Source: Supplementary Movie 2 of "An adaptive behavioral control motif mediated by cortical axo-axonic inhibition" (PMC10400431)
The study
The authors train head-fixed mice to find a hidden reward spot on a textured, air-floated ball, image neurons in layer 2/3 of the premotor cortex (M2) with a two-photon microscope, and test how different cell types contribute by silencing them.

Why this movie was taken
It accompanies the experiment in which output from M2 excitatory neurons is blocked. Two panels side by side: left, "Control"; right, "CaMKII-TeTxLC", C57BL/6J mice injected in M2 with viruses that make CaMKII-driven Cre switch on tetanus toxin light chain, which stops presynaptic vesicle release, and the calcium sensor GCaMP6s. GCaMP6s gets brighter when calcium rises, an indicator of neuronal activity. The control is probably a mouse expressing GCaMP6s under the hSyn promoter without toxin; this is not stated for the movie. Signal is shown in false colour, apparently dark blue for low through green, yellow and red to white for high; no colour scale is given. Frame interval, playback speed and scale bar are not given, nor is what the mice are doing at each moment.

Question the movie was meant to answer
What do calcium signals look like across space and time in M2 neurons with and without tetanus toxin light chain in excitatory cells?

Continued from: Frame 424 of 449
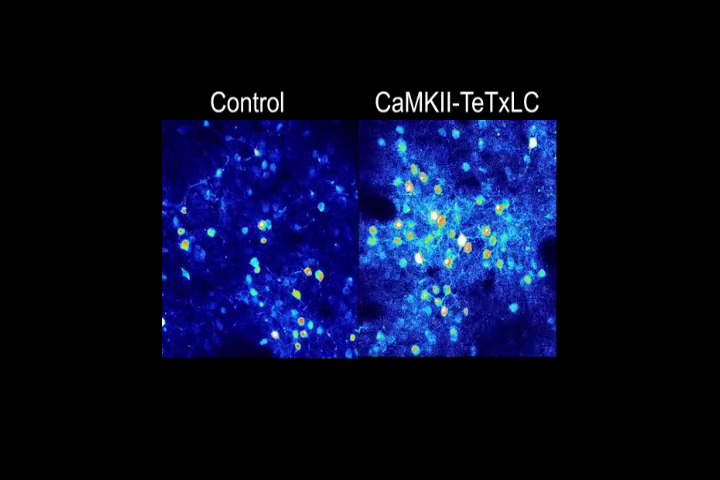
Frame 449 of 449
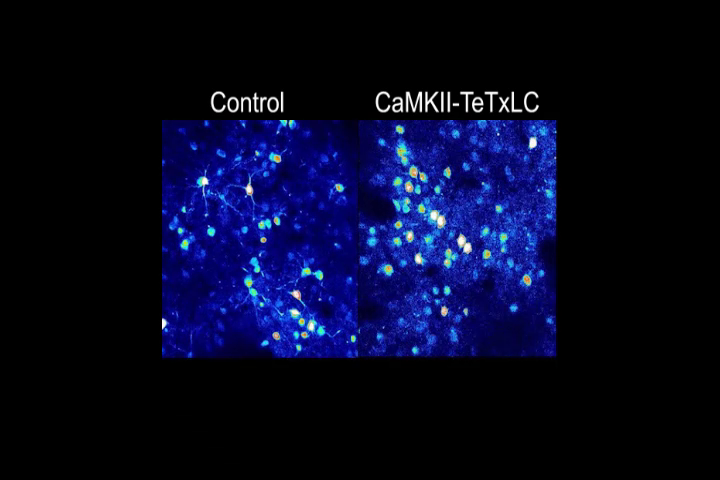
The toxin-expressing network ends with one of its strongest surges. The centre first dims slightly, then the lower neuropil brightens sharply, and in the next images calcium floods the upper-left and central neuropil. The upper-left chain, modest in the previous rise, lights up strongly beside the left-hand vessel. The lower neuropil takes a full part at the start, although the bright lower somata gain little; its lead, and part of its early emptying, fit a field scanned from top to bottom. The activation in my last note was therefore probably a prelude. The haze drains steadily while both central pairs stay at or near saturation and most other somata dim.

Control becomes more active as the toxin field empties. An upper neuron and a lower cell brighten, then two upper-left neurons fill their somata and radiating dendrites nearly together, followed by a lower dendritic mesh, over dark neuropil.

Blocking excitatory output thus leaves vigorous calcium activity, recruited here in broader surges, consistent with shared input meeting weakened inhibition. One field per condition, with unknown behaviour, expression and scaling, cannot establish that cause.

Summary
Layer 2/3 neurons of M2 load calcium when they spike, and GCaMP6s reports this slowly. Toxin light chain blocks vesicle release, so poisoned pyramidal cells can still be driven but should barely drive their partners.

The toxin-expressing network alternated between lulls and shared activations, in which calcium filled the neuropil along with many somata. The strongest surges peaked near frames 42, 134, 205, 222–225, 352–354, 386–396 (two in succession) and 432, with a moderate one near 269. Smaller ones came near 18, 37, 77, 101, 114, 149 and 424, and very weak ones near 326 and 346. Their membership changed: the upper-left chain hardly joined at 269 but lit strongly at 42, 225, 354 and 432, and the lower neuropil was a weak partner at 101 but a full one at 205, 222 and 430. Somata outlasted the neuropil, and a few cells filled on their own schedule.

Control neurons mostly activated singly or in local groups, often with resolvable dendrites (121, 198, 449). A compact surge appeared in the lower group near 274.

Shared input meeting weakened inhibition could explain the toxin pattern, but this is a guess. In another circuit, toxin silencing of excitatory newborn granule cells came with lower activity of inhibitory PV cells and hyperactivation (PMC10780870). Frame interval is unknown, so durations cannot be given, and about half the frames are repeats.

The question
The movie answers partly. It clearly shows what the signals look like in these two fields. With toxin, calcium activity persists and is repeatedly organised into broad, uneven surges of neuropil and somata, separated by quieter periods. Up to nine in ten detected somata step up together from one image to the next (222), against at most about one in five in control. The median correlation between pairs of somata is about 0.4 with toxin and near zero in control; after subtracting local neuropil it is about 0.15 and zero, so much of the difference is shared haze. In control, scattered neurons and local groups brighten over mostly dark neuropil, which changes only slowly and slightly. The contrast is one of degree: control can recruit widely (420), and weak toxin events resemble it (346). The movie cannot show that toxin caused the difference, because there is one field per condition, and behaviour, expression, focal depth and display scaling are unknown. Large synchronous events also occur without toxin in some GCaMP6 transgenic lines (PMC5604087), so sensor expression is another possible cause. It also does not show that release was blocked.

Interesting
First, toxin surges select different regions (upper-left chain weak at 269, strong at 225, 354 and 432). Distinct long-range inputs or patchy inhibition could choose the members. The shift is clear; the cause is uncertain. Test: cluster events across sessions, image labelled thalamic or cortical axons, and silence each input.

Second, the lower field seems to lead and the upper field to lag in nearly every toxin surge (41–42, 98–101, 350–352, 428–430). The lag grows smoothly from bottom to top, adds up to less than or about one distinct image, and is almost absent from left to right. That fits line-by-line scanning better than a travelling wave, so the surges may start almost simultaneously everywhere. Somata and nearby neuropil also rise together within this resolution. Confidence is moderate, because the scan direction is not stated. Test: rotate the scan axis, image faster, and add a soma-targeted sensor.

Third, the lower group in control is repeatedly active with lit dendrites (53, 117, 274, 333, 449), suggesting a local ensemble with shared input or recurrent connections. Repetition is visible, but chance overlap and slow decay are not excluded. Test: compare correlations with shuffled data, stimulate single members holographically, and ask whether toxin weakens their influence on neighbours.

